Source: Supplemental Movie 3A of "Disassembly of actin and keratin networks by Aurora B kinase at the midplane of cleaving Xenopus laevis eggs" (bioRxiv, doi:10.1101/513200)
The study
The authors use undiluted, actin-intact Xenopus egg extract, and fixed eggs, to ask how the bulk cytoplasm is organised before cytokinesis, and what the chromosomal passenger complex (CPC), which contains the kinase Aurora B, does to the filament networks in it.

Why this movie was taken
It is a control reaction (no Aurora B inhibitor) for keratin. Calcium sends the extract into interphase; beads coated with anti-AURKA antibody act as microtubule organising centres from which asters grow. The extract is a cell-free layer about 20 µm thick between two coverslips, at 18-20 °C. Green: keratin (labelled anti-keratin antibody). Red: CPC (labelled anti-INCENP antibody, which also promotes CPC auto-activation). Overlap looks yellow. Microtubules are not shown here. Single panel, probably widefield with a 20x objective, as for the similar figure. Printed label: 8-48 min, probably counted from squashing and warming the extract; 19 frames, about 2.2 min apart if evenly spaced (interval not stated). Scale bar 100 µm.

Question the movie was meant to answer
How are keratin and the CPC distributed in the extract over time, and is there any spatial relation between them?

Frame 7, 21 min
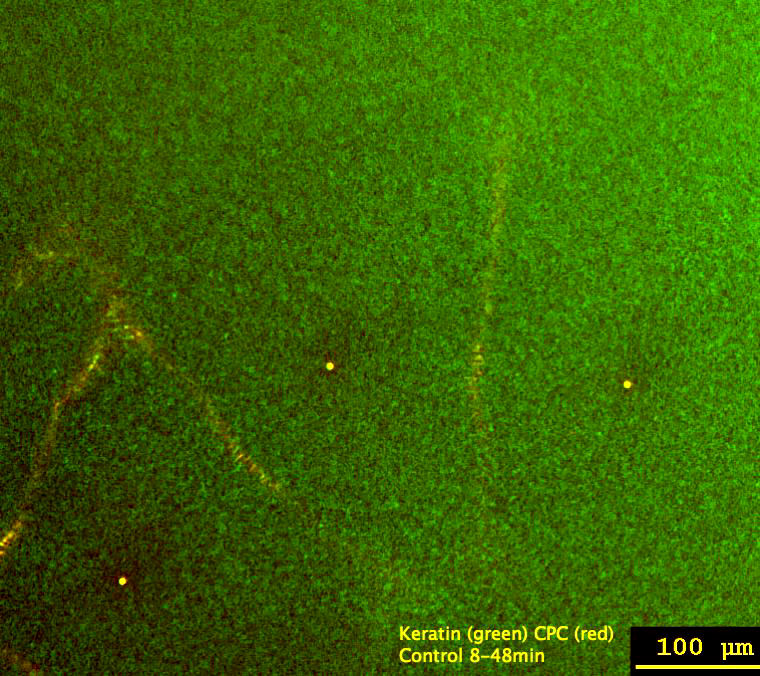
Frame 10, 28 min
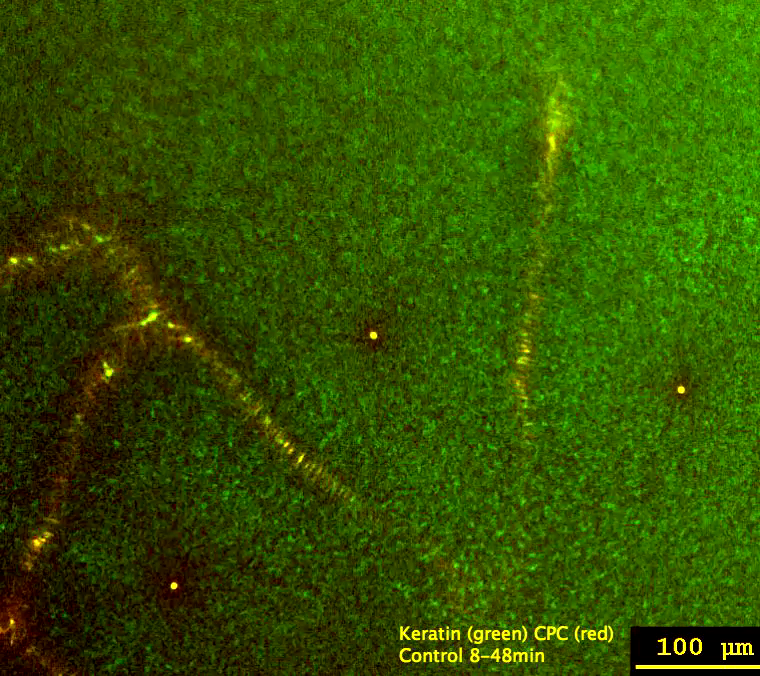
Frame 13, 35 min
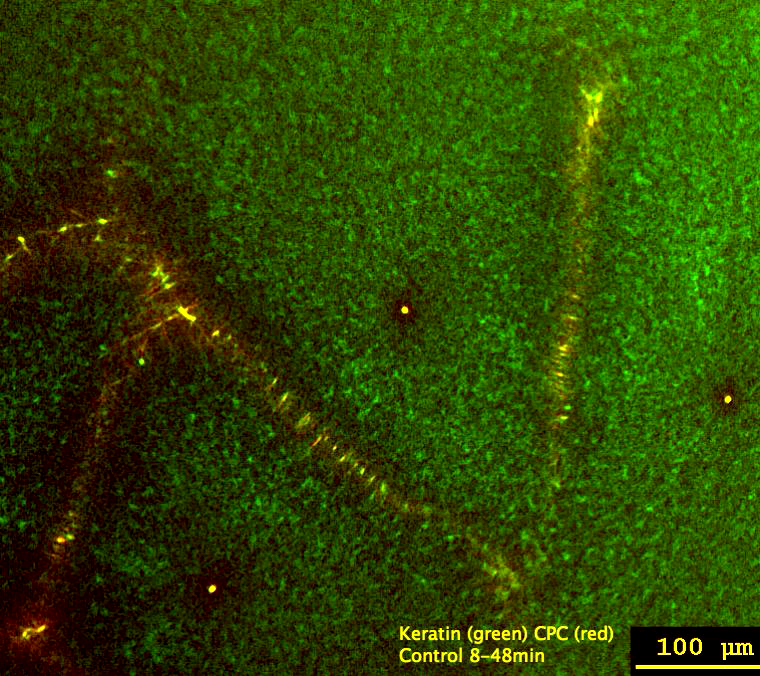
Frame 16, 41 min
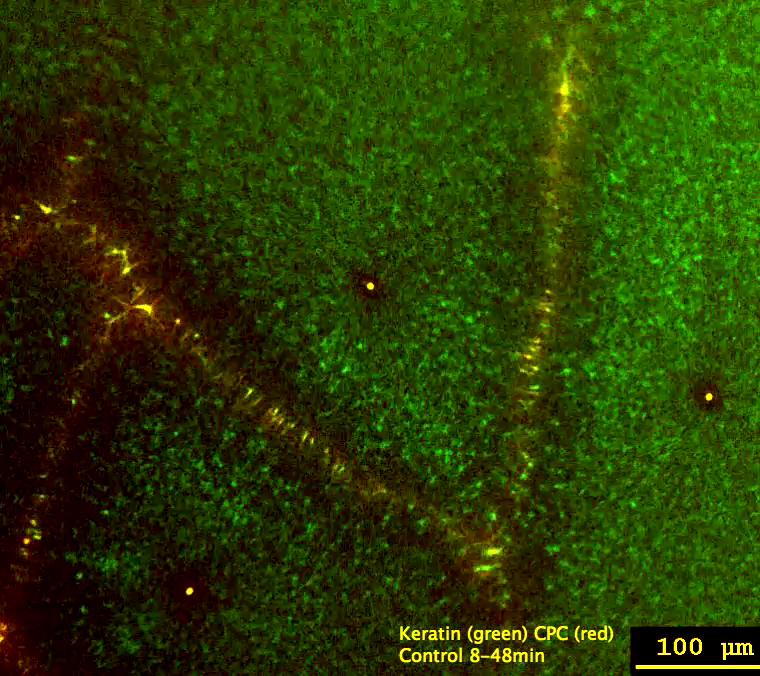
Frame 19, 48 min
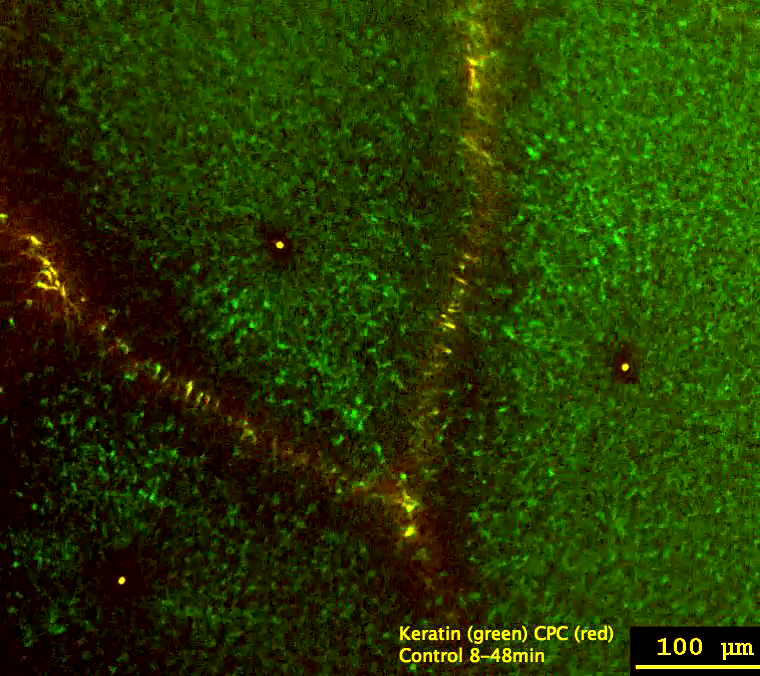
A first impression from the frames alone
A keratin-positive clump travels along the boundary into the junction. Seen: one compact clump with strong keratin signal can be followed in the close-ups. It stays about 50 µm from the bright junction clump until about 32 min, then moves in to about 20 µm by 44 min, near 3 µm/min, before joining the branched cluster. Inference: the boundary seems to carry or contract material along its length toward the junction. The notes report only final compaction. Actomyosin contraction, minus-end motors or shortening of the boundary could do this.

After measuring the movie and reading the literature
One boundary clump is drawn into a junction
In frog egg extract, one keratin clump at the border between microtubule asters (1 of 4 border features followed) closes about 36 µm on a three-way border junction, and in one other reaction the chromosomal passenger complex drifts slowly towards junctions early on; the cause is untested.

What cannot be shown comes first. No movie tests the cause: microtubule bundles are not imaged here and no motor or myosin inhibitor was used. No other movie can repeat the keratin event. Identity of the clump is unsure across one 2.2 min gap.

Where asters meet in this extract, CPC collects on microtubule bundles and the keratin network is broken up, leaving fragments on the boundary. One keratin clump stays 56-58 µm from a three-way junction until 32 min, then comes in to 20 µm by 44 min, 3.2 µm/min. A keratin aggregate in the neighbouring aster stays 68-73 µm from the junction while the clump moves away from it, from 33 to 59 µm. So drift, or the junction moving through the field, does not explain it.

Two details soften it. In frame 15 the clump is in two pieces and in frame 16 a residue may stay behind, so possibly only the leading part arrives. In frames 13-14 and 17 it carries little CPC, and in frame 13 it hangs from a junction arm by a thin CPC strand.

It is not a property of the whole boundary. Three other boundary features do not converge: Q at or near the same boundary, 95-100 µm away; its lower bar cluster, about 204 to 211 µm; and the nearest bar on another boundary, 28-35 µm (both). So 1 of 4 moves in, and general transport or contraction along the boundary is not supported.

In a separate reaction, Movie 1A, CPC texture near junctions drifts towards them at 0.70 µm/min (95% CI 0.33-1.06; 11 of 14 edge-ends, 7 of 8 edges; sign p=0.07) in frames 11-20. Against this, three ends go the other way, the drift reverses later, and linking single puncta showed no bias. It concerns CPC, not keratin.

The likeliest reading, an inference, is local coalescence of CPC bundles that drags keratin along. Plus-end hubs in egg extract merge even with dynein inhibited. Flow in the soft channel, boundary remodelling and a broken track remain rivals.

The paper reports keratin fragments accumulating on boundaries and suspects plus-end transport; Figs 1-3 show thick CPC at junctions but no motion. Against PMC12516129, what is left as new is small: one keratin clump entering a junction, and an early CPC drift in one reaction. Faster keratin, CPC and tubulin imaging, with MKLP2, dynein and myosin inhibition, would decide.

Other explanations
(a) Cytosol flow in the softened boundary channel. For: boundaries are low-resistance channels (source Fig. 3); inward flow along interaction zones occurs as asters separate, and bead asters separate here. Against: other boundary features stay put. About 0.2. 
(b) Boundary remodelling: the lower boundary moves and fades from frame 13 and repositions the clump; clump-P is constant until frame 15. Against: the clump closes 36 µm on the junction while P and Q keep their distance. About 0.15. 
(c) Different clumps, or only a fragment, across frames 15-16. For: two pieces, then a residue. Against: one peak of that brightness per frame, and the distance had already fallen from 56 to 40 µm. About 0.13. 
(d) Actomyosin contraction of the boundary. Against: F-actin bundles are cleared there (source Fig. 1); no general shortening. About 0.04; actin at the sides could still pull. 
(e) Dynein/minus-end transport. Against: hub merging survives dynein inhibition. About 0.03. Not tested here.

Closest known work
Nearest: PMC12516129 (opened in part): Aurora B- and MKLP2-dependent noncanonical asters, plus-end hubs at compartment borders, merge spontaneously without dynein. Same kind of extract and of coalescence; differs in having no bead asters and, in the passages read, no keratin or three-way junctions. What is left as new: one keratin clump entering a junction, and weak early CPC drift to junctions in one reaction.
PMC7759381 (opened in part): networks, keratin included, co-move with asters; inward counter-flow along interaction zones towards the midpoint between asters. 
PMC13640693 (opened in part): midplane fluidisation, inward midplane flow, thin layer of keratin aggregates. 
PMC12979205 (opened in part): aster invasion and compartment fusion, a different process. 
Not opened: PMC6639026 (published version of the source) and PMC5996955 (Prc1E/Kif4A), both cited; either may describe it.

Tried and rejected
Stage drift or junction relocation alone: rejected with aggregate P. Uniform edge shortening: rejected by Q, the lower bar cluster and the bars of the second boundary and by a near-zero affine prediction in 1A. Channel misregistration between 3A and 3B: within 0.1 px. Linking CPC puncta in 1A: 29 tracks, mixed signs, no support. Cross-correlation then recovered injected shifts of 0, +3, -3, +6 px as 0.02, 2.77, -2.90, 5.36; it was chosen after the linking result, so the 1A drift is exploratory. The striking kymograph partly reflects poor early tracking of junctions g and h; a check kept ends at a-f, including the c and e ends of edges to h and g, whose far end is less surely placed. My first draft called Q an aster-interior control; its CPC signal puts it at or near the boundary, so it now counts against transport. Not run: interior PIV; no inhibitor movie allows a mechanism test.

